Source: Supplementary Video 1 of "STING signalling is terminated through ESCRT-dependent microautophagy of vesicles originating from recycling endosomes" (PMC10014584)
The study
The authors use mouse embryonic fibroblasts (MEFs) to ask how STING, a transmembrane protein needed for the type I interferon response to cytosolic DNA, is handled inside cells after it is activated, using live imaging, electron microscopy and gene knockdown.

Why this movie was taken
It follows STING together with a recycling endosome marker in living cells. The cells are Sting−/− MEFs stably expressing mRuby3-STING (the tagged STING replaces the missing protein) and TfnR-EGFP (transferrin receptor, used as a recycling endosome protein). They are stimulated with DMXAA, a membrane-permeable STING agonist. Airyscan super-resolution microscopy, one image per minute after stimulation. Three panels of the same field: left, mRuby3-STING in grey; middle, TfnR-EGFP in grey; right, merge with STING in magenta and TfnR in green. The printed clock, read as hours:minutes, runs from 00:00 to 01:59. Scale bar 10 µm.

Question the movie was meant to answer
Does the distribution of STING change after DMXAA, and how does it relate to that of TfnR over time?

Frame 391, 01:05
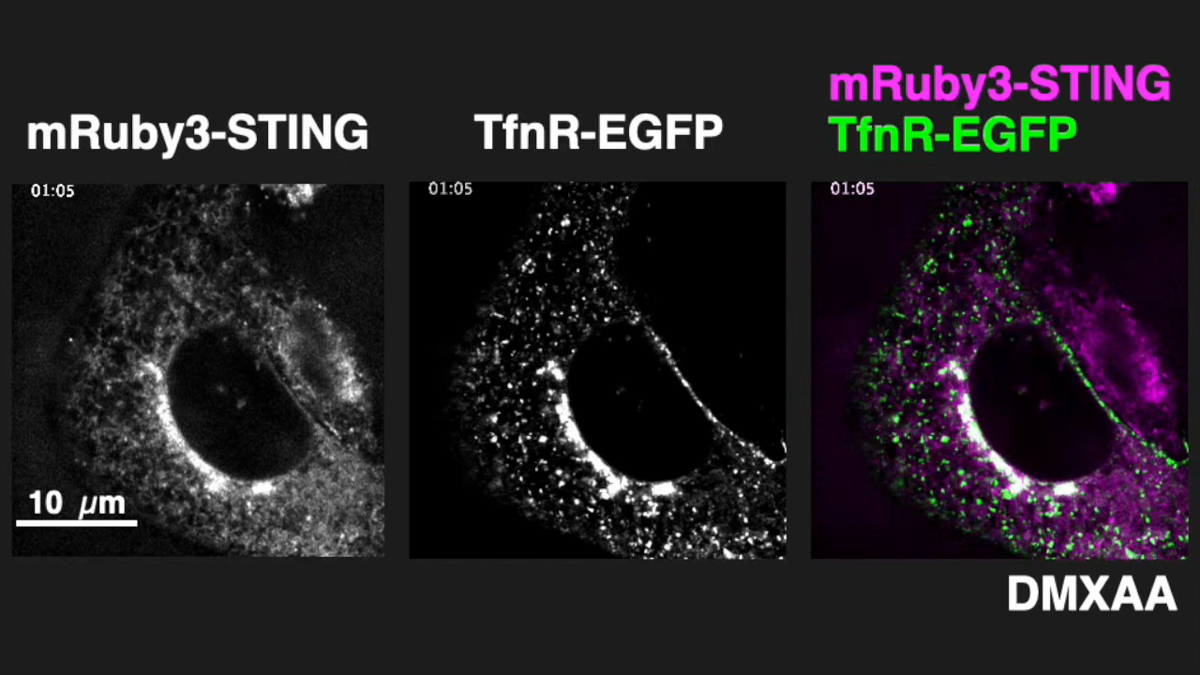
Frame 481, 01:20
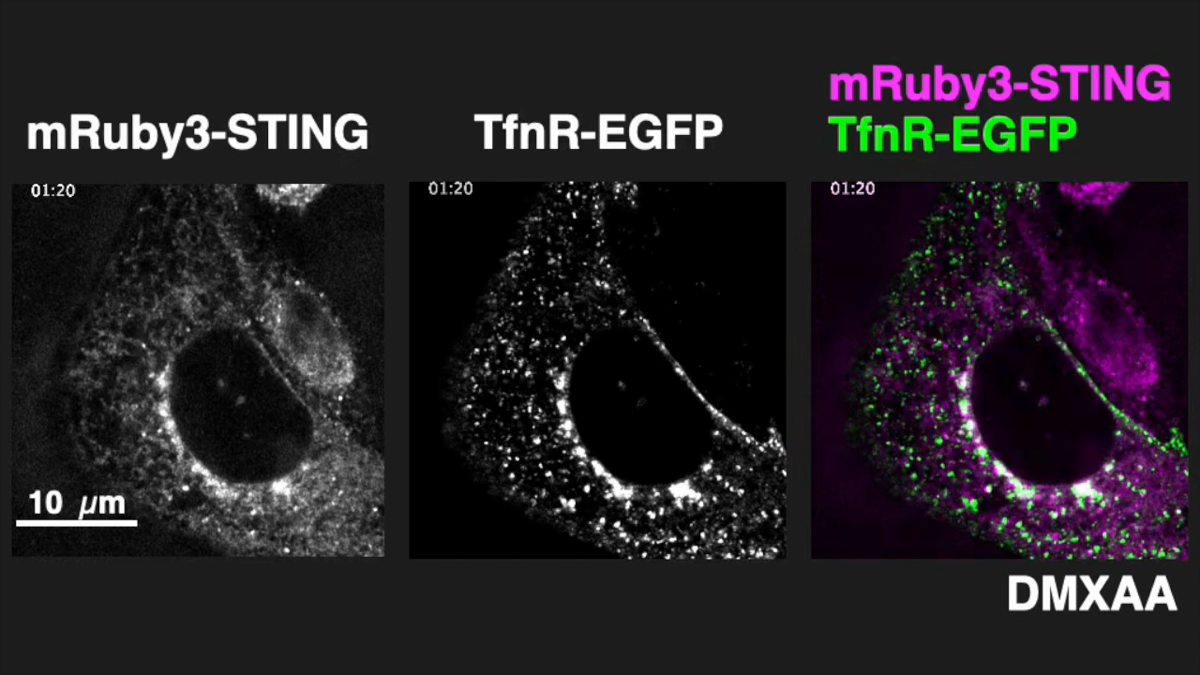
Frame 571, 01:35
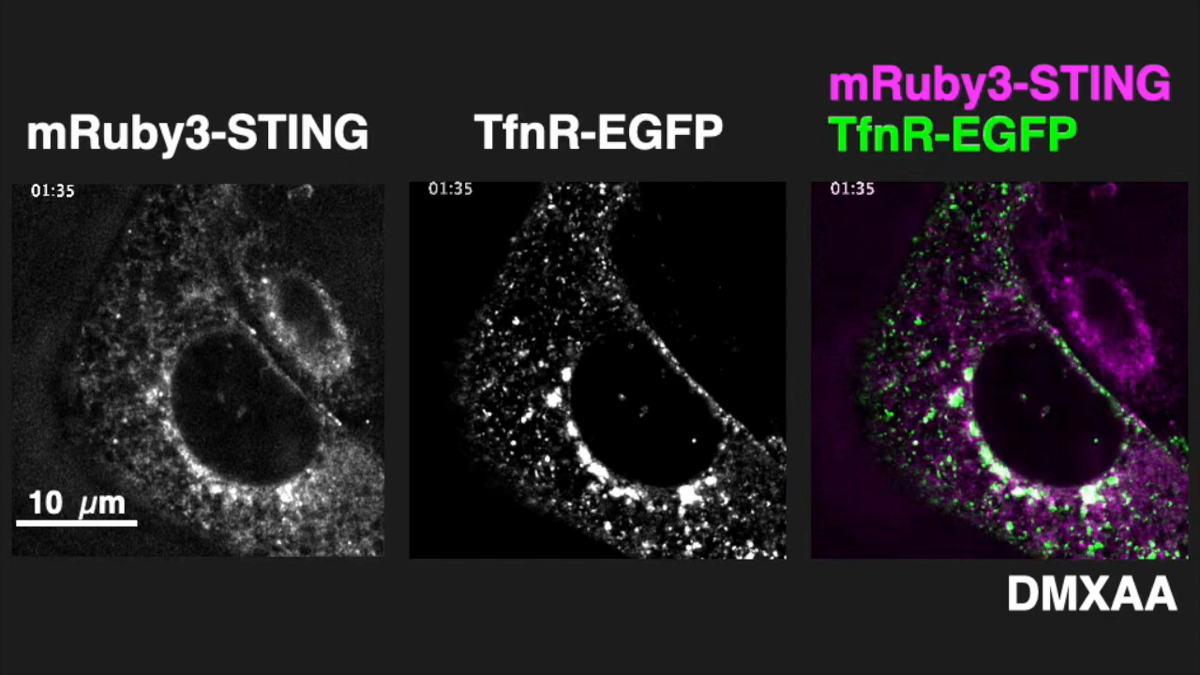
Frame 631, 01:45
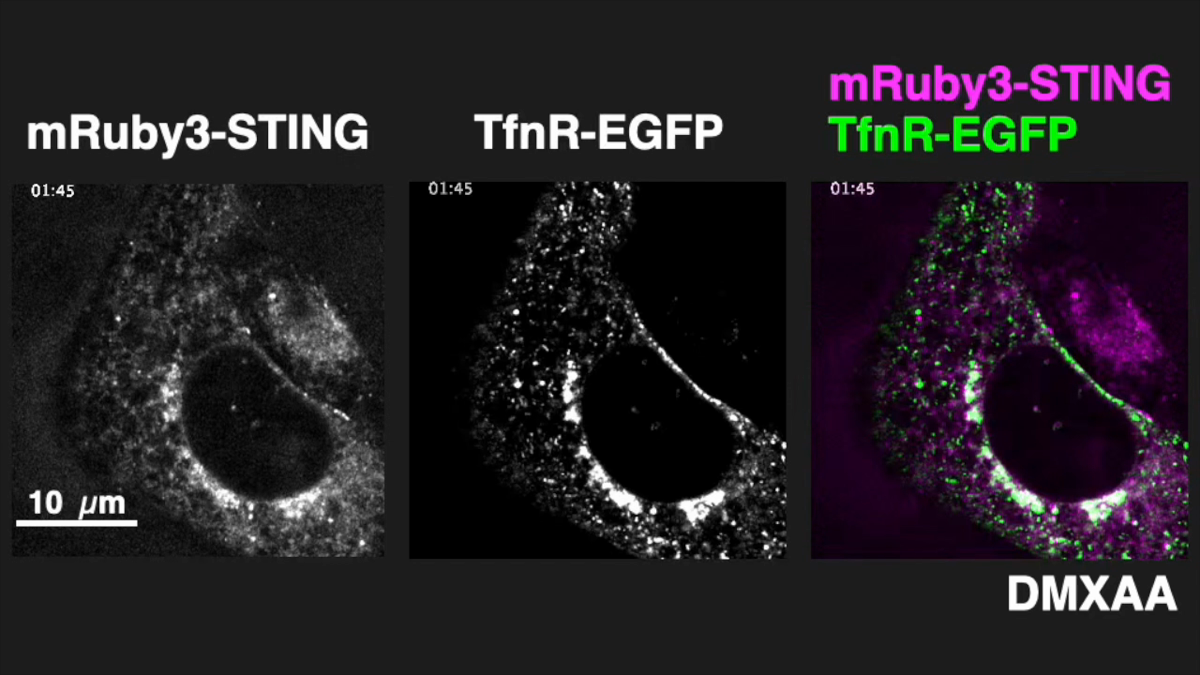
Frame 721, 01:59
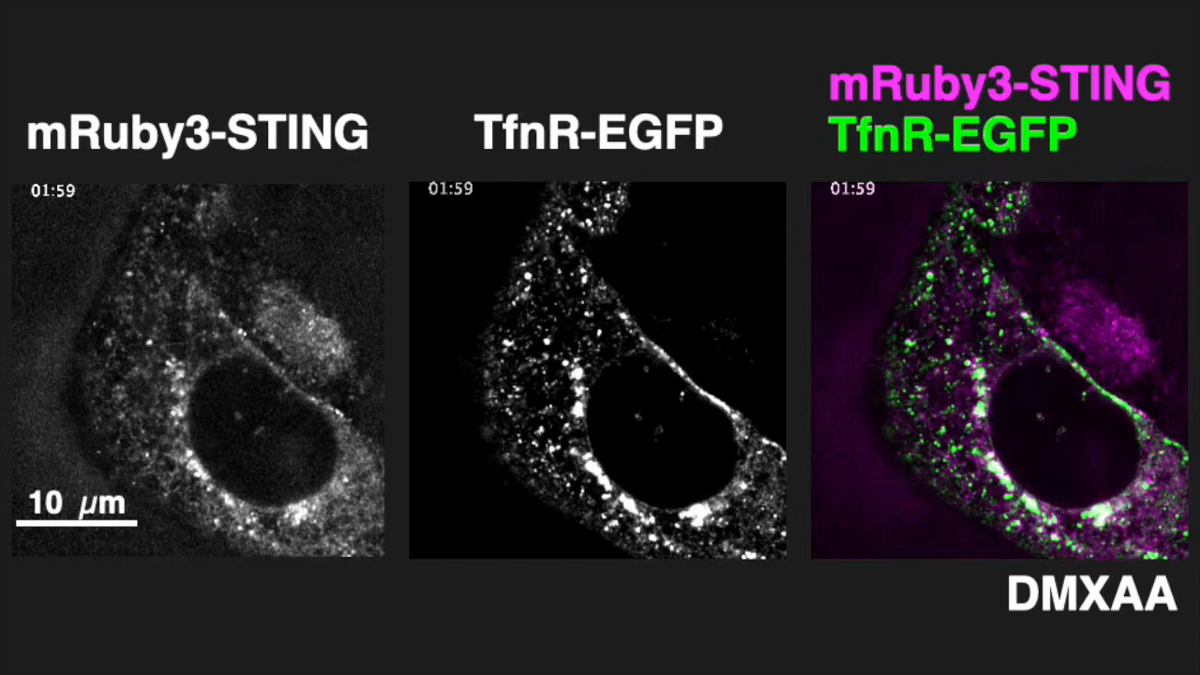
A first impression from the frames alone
The shared STING and TfnR compartment goes from crescent to ribbon to beads, regroups, then loosens again. Frames: the broad crescent narrows to a thin ribbon by 01:05. It breaks into beads spaced along the nuclear envelope by 01:20 to 01:29, gathers into three denser clusters from about 01:40, and loosens into beads by 01:59. TfnR follows the same outlines throughout. Inference: two independent organelles would be less likely to match through several shape changes, so the proteins probably share membranes or sit in tethered ones. The beading resembles Golgi fragmentation into mini-stacks or a ribbon severed by carrier export, and the regrouping suggests microtubule-based gathering. The images do not resolve fusion, and a changing focal section may explain part of the thinning.

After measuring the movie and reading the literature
Shared STING–TfnR band beads in one cell
In one filmed cell, a band of membrane beside the nucleus carrying both the immune sensor STING and a recycling receptor became thin and then broke into a row of beads shared by both, but the only other cell that could be measured did the opposite, so this is not shown to be a general step.

The limits come first. One cell was filmed with both proteins, in one optical plane, without a Golgi marker, and the one other cell that could be measured did not bead. Identity of the membrane, its cause and any link to STING activation are untested.

Within that cell, the first half of the sequence is there. Outward from the nucleus, the STING band narrows from 1.85 to 1.14 µm and the TfnR band from 1.38 to 1.03 µm. The largest piece of the band holds 0.91 (STING) and 0.83 (TfnR) of the bright area at 30-45 min but 0.33 and 0.31 at 78-90 min, with a break at about 71-77 min in both. A strict threshold shrinks the change, so some unevenness was already present. The second half is slight: the share recovers only to about 0.4, final loosening is clear for TfnR only, and both bands rewiden.

The shapes match. Along the rim the channels correlate at 0.67-0.77 from 30 min on, against 0.32-0.51 with TfnR from another minute. Peripheral TfnR spots give almost no STING signal, so this is not leakage, although the merge panel does leak.

Three ordinary causes were tested. Nuclear movement follows the break rather than preceding it, and does not track it. Saturation could hide gaps in STING, but only at far more saturation than the movie has, and not in TfnR. A change in height remains open, since there is no z-stack, and an unstimulated cell in the paper already shows GM130 in pieces.

Video 3 goes the other way. With the same rim measure, the STING band becomes more continuous: largest-piece share rises from 0.42-0.58 before 50 min to 0.66-0.99 afterwards, and its rim area grows. Beading is therefore 1 of 2 cells.

The best account for this cell is a joined Golgi and recycling-endosome complex that shrinks as STING leaves. Golgi-associated recycling endosomes that detach are known, as is AP-1 sorting of STING into clathrin vesicles. Shared membrane is inference; single-molecule work finds STING-TfnR co-localization rising only at 120-360 min. Severing and microtubule gathering have no evidence here.

The source paper prints the endpoints of this very cell, a band at 60 and beads at 120 min; the passages read mention only co-localization from 60 min. What remains is the timing in one cell, of modest interest. Z-stacks with GM130, TGN38 and Rab11 in many stimulated and unstimulated cells would decide it.

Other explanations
1. A height or focus shift exposes a naturally lumpy Golgi (0.4 as main cause). For: one plane; unevenness already present at strict threshold; GM130 already in pieces in an unstimulated cell. Against: lateral nuclear steps follow, not precede, most of the break and do not track it; nuclear area and sharpness change smoothly. Not excluded without z.
2. Saturation hid earlier gaps (0.15). For: brightening the late STING beads 1.5x or 2x and clipping raises its share from 0.32 to 0.48 and 0.75. Against: that needs 22-40% saturated pixels, real value about 8%; TfnR stays at 0.34-0.42 under the same treatment and is about 8-10% saturated from 45 min to the end.
3. Colour bleed-through (under 0.05): grey-panel slope about 0 at peripheral TfnR spots.
4. Ribbon severed by STING export, then gathered along microtubules (0.1). For: AP-1/clathrin export of STING is known. Against: untested here, regrouping tiny, Video 3 opposite.
5. Two independent organelles following the nuclear outline (0.15): same-minute match 0.63-0.77 exceeds 0.32-0.51 from another minute, but tethered neighbours cannot be told from shared membrane.

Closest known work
Nearest, opened: PMC10014584 (source; keyword passages and figures): same cell, both endpoints printed. Left as new: the per-minute timing of thinning and break (about 71-77 min), the same-minute match of the two channels, the weak regrouping, and the opposite behaviour in Video 3. PMC10784591 (opened, passages): STING with TfnR/Rab11 by single-molecule imaging in MEFs, co-localization up only at 120-360 min; no shape change. PMC13408501 (opened, passages): Golgi-associated recycling endosomes mature and detach with AP-1; other cargo. PMC11567898 (opened, passages): ARF1 compartments mature into recycling endosomes, TfR cargo. PMC9605868 (opened, abstract passage): AP-1 sorts STING into clathrin vesicles. PMC10511044 (opened, passages): STING in nocodazole mini-Golgi, drug-made fragments. PMC7202783, PMC6713163 (abstracts only): stack-endosome association; Golgi ribbon as linked stacks. Seven searches found no timed STING-TfnR band-to-bead sequence.

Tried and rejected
Merge-panel co-localization: green leaks into magenta; redone on grey panels, rim correlation fell from about 0.8 to 0.7 and distant from about 0.6 to 0.3. First nuclear outline failed in many minutes, replaced. Whole-image fragment count for Video 3 was not the same measure; redone at the rim. My earlier suspicion that nuclear steps caused the break: they come after it and do not correlate. Radial STING-TfnR offset: none beyond about 0.1 µm. Sudden focus loss: no drop in image similarity after 24 min. Three regrouped clusters: the count falls only from about 8 to 6.4 pieces.

